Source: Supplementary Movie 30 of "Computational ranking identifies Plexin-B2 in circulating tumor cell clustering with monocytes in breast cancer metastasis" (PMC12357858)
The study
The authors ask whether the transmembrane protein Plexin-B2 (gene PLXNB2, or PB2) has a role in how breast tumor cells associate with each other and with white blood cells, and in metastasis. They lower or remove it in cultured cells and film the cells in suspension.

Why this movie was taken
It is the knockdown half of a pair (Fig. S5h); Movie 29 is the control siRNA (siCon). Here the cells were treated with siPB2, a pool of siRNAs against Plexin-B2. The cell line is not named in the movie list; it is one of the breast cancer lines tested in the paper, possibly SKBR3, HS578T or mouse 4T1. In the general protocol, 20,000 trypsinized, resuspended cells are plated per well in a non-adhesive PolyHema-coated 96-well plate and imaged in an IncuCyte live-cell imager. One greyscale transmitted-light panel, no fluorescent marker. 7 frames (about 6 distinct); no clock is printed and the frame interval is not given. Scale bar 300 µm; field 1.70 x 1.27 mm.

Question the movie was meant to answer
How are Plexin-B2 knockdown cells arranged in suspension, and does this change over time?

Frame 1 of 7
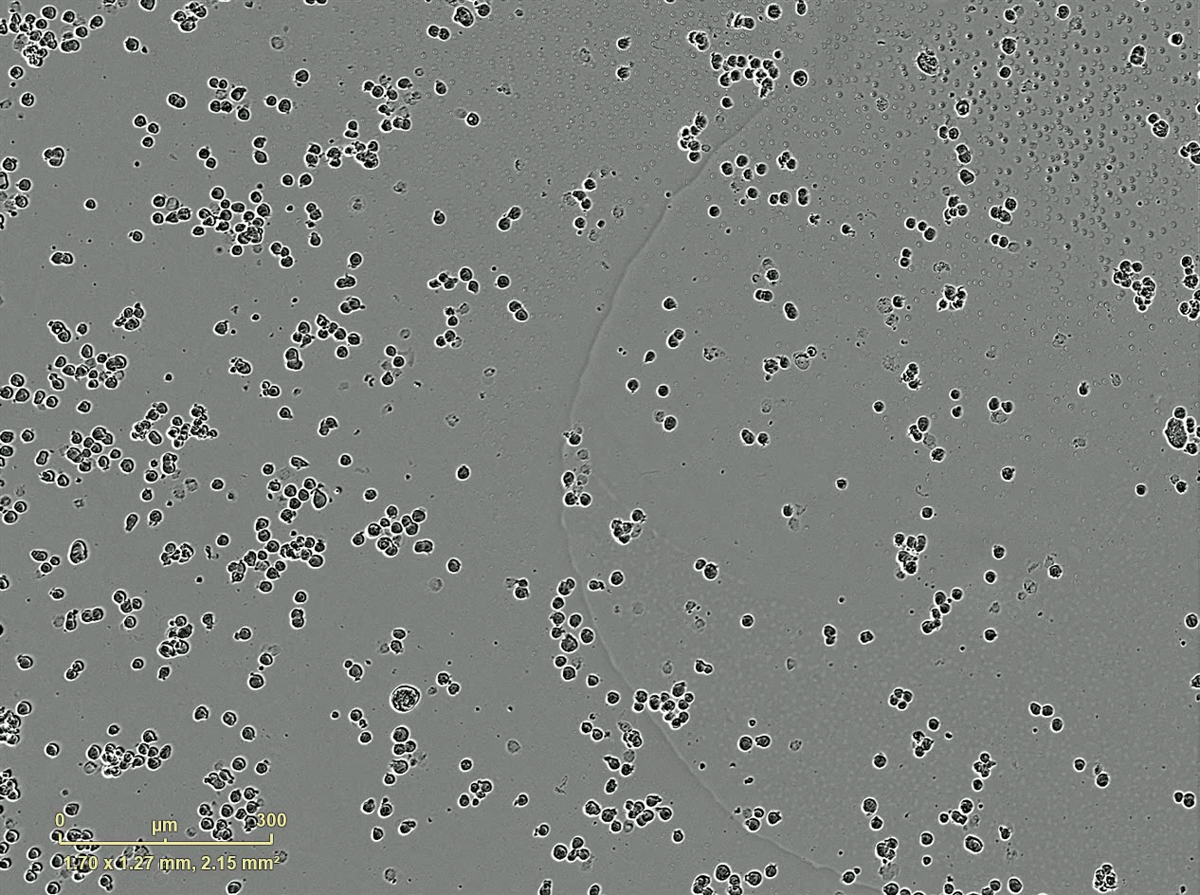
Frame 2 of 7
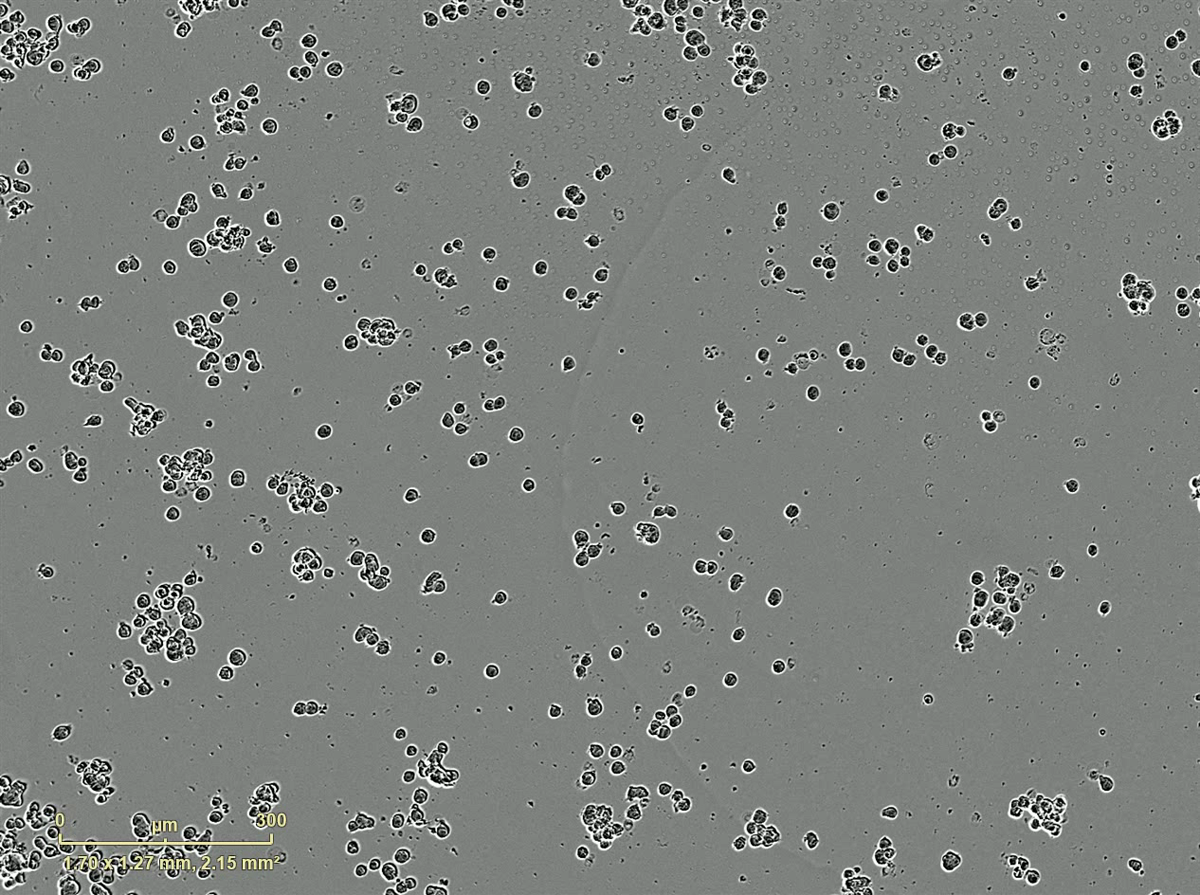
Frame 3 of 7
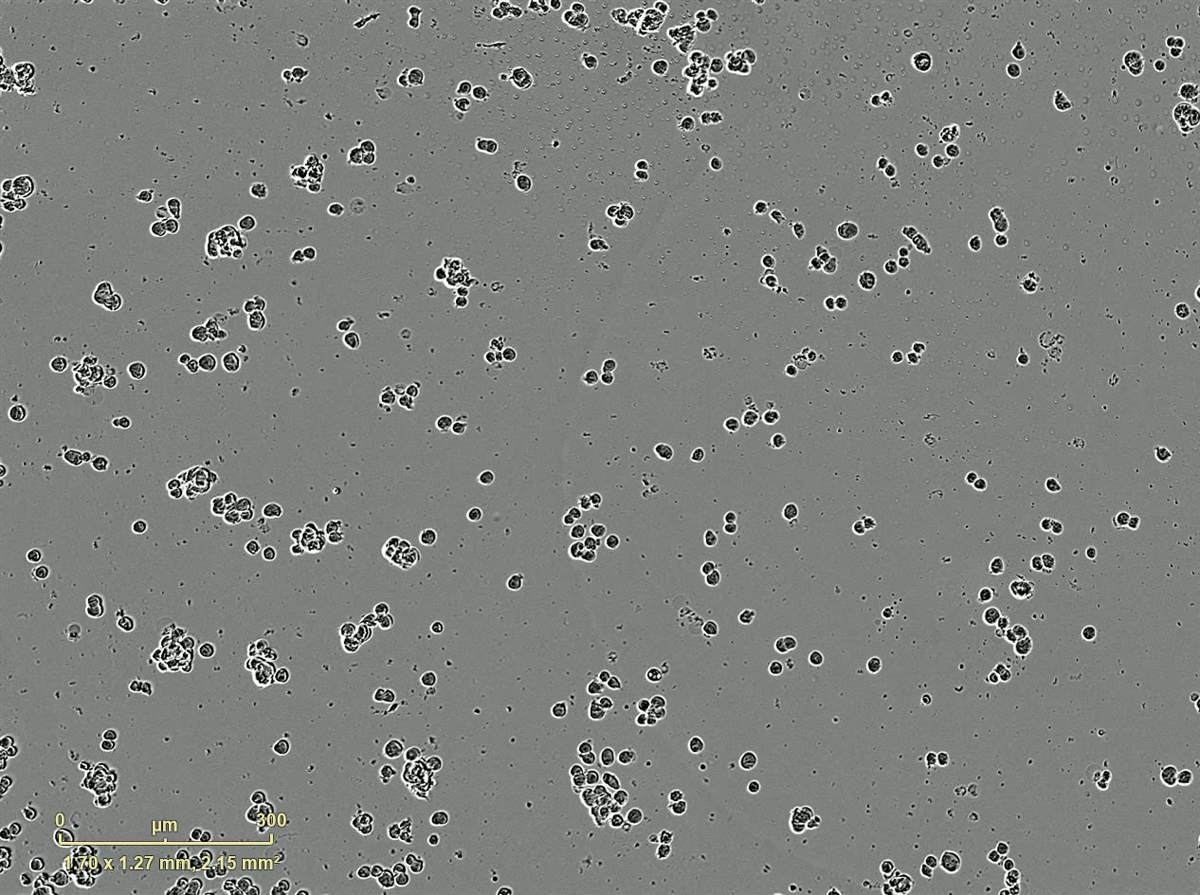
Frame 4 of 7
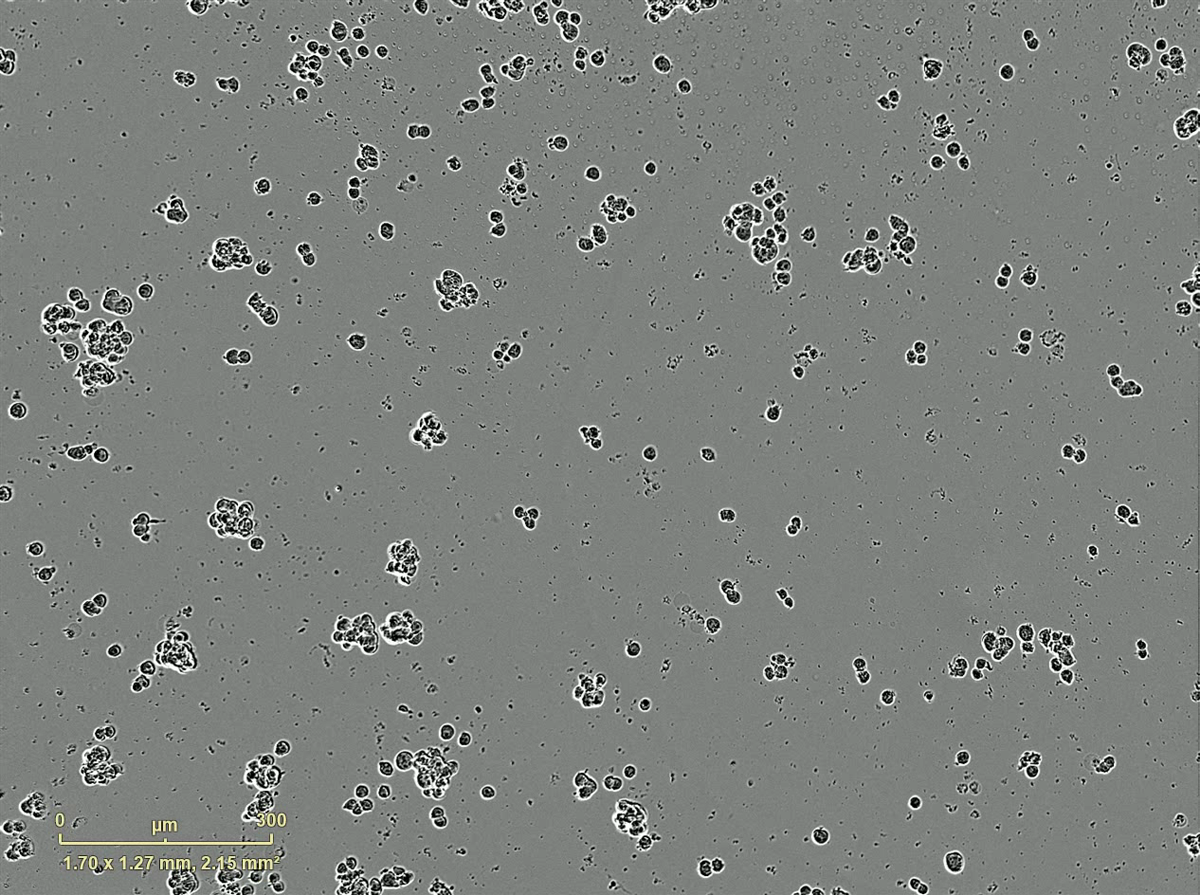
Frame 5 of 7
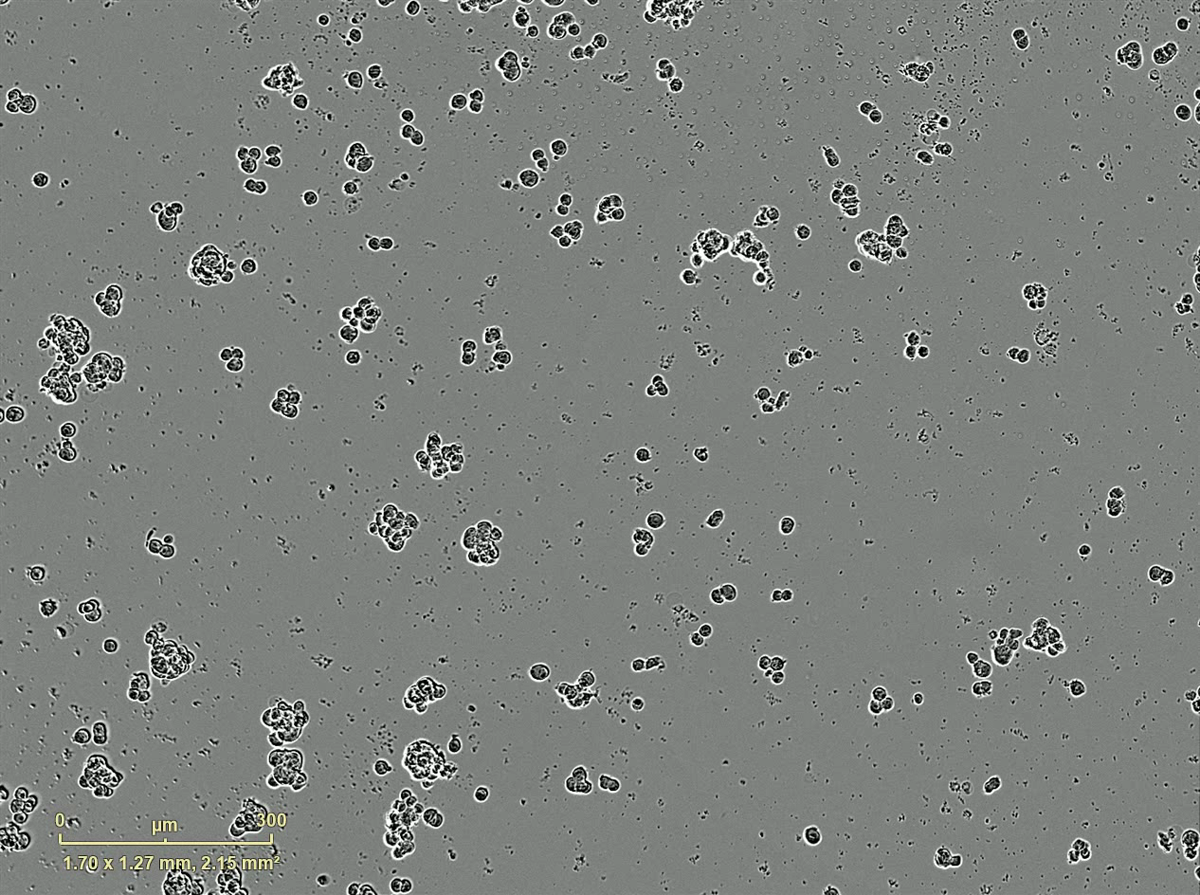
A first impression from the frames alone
Cells and clusters appear to lose mobility as the movie proceeds, so encounters may run out. Seen: between frames 1, 2 and 3 the arrangement changes so much that few groups can be matched. From frame 5 to 6 many knots, and even single cells and pairs, sit at nearly the same places, and a few of the small units already hold position from frame 4. Inference: the motion bringing cells together (convection after plating, rolling) decays, or cells begin to hold weakly to the coating or settled debris. A size ceiling could then reflect arrested transport rather than weak adhesion, a rival to the Plexin-B2 reading that the notes did not raise. Unequal frame intervals could also produce this.

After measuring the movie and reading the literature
Floating tumor cells gradually stop moving around
In this film of Plexin-B2-depleted mouse breast cancer cells on a non-stick surface, few small groups keep their place at first and about two thirds do by the last step, but another cell line also slows with or without the depletion, and clump size in this field was not rising even while cells still moved; why they stop is untested.

The decisive tests cannot be run here: there are no time stamps, no replicate wells and no rocking test. A search for a shared shift of cells in early frames found no bulk drift, so the cause of movement and of its loss stays untested.

The loss itself is real in this one field of 4T1 cells (Fig. S5h). After registering frames on stuck debris, small units with a counterpart within 25 um one frame later go from 33 of 183 to 38 of 133, 41 of 119, 67 of 130 and 91 of 133; minus chance, 0.07 to 0.64. Three thresholds and three radii agree. Clusters rise from 0.21 to 0.51. Frame 7 is a copy and was left out. The stop is partial: 42 of 133 small units lack a counterpart at the last step, and clusters still fuse.

A shorter last interval remains possible, but the rise spans four steps, debris matching is nearly flat from frame 2, and clusters turn and merge between frames 5 and 6.

The control evidence is split. The paired 4T1 control does not stop: 15 of 96 at its last step, about chance, while its stuck debris registers well. In HS578T both arms slow, control (85 of 155) at least as much as knockdown (33 of 75), mostly after the first step and with levels that depend on threshold. Large mats park in the MDA-MB-231 control. So 2 of 5 other films repeat it, 1 contradicts, 2 are unclear or untestable. A Plexin-B2 effect on movement is not supported; one field per arm cannot exclude it. Debris is no obvious anchor in Movie 30 (5 of 5 steps without difference), though one control step showed one.

Stopping is probably not the main cap on cluster size. Mean object area is flat through frames 1-4 (1342 to 1373 um2) while cells still rearrange, and the control field grows from 879 to 2939 um2. Against this, the paper's pooled knockdown curve does rise before flattening, and covered area in this field falls, so exit or compaction may hide growth.

The paper reports cluster area and number, not movement in suspension; its no-change motility result is for MDA-MB-231 knockouts. The nearest paper opened, PMC7787963, already links slow floating-cell movement on polyHEMA to failed aggregation. I read this as ordinary coming-to-rest in the assay (about 60%, inferred).

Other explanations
1) Unequal frame interval, about 20%. For: no clock; debris count flat at 5-6 (1411 to 1343). Against: rise spread over four steps; debris matching nearly flat over steps 2-6 (0.30, 0.30, 0.29, 0.36); clusters turn and fuse between 5 and 6. Not excluded.
2) Plexin-B2 loss lowers movement or raises sticking, about 8%. For: in the 4T1 pair only siPB2 stops (91 of 133 against 15 of 96 at the last step). Against: HS578T order is reversed (85 of 155 control against 33 of 75 knockdown). Paper: migration and invasion NS in Fig. S6e, but that is MDA-MB-231 knockout in a chamber assay, so weak evidence for 4T1 in suspension.
3) Debris anchors cells, about 5%. For: debris rises from 390 to about 1400 and stays put; one of eight siCon steps (2-3) shows more debris near held units (1.6 against 0.9, p<0.001). Against: no difference in 5 of 5 steps of Movie 30 (p 0.20-0.95), and 4T1 siCon keeps moving over ~1100-1200 specks.
4) Lower crowding lets units stay put, about 5%: neighbour counts are equal for held and moved units in the last step (2.0 and 2.0).
5) Artefact (copy frame, drift, threshold), about 2%: excluded by checks.

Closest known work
Nearest: PMC7787963 (opened, passages by word search): PKN2-depleted fibroblasts on polyHEMA flat-bottom wells move more slowly in the first hour and rarely aggregate. Same: movement of floating cells as a limit on aggregation, same coating, 6 h films. Different: gene, cell type, and early speed; no progressive stop in the passages read. Left as new: only the measured step-by-step rise of stationary units in one 4T1 siPB2 field. PMC6361217 (opened, passages): aggregation and compaction phases, 4T1 aggregating in 12 h; no stopping in passages read. PMC6237340 (not opened, abstract): flow and dish movement before settling make seeding uneven. PMC10483614 (not opened, abstract): active coalescence in 3D.

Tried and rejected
Whole-frame correlation was useless (0.02-0.06). Mask overlap also rises in 4T1 siCon (0.18 to 0.48), but position matching finds few held small units there, so it reflects dense mats in one place and was not counted as a repeat. Debris count as a clock saturates. Matching Fig. S5h panels to frames by eye failed, so no interval was recovered. Bulk-drift search found none, which removed my first wording that early flow decays. Debris anchoring: no relation in Movie 30. 231 films are sparse fluorescence and poorly served by this segmentation.

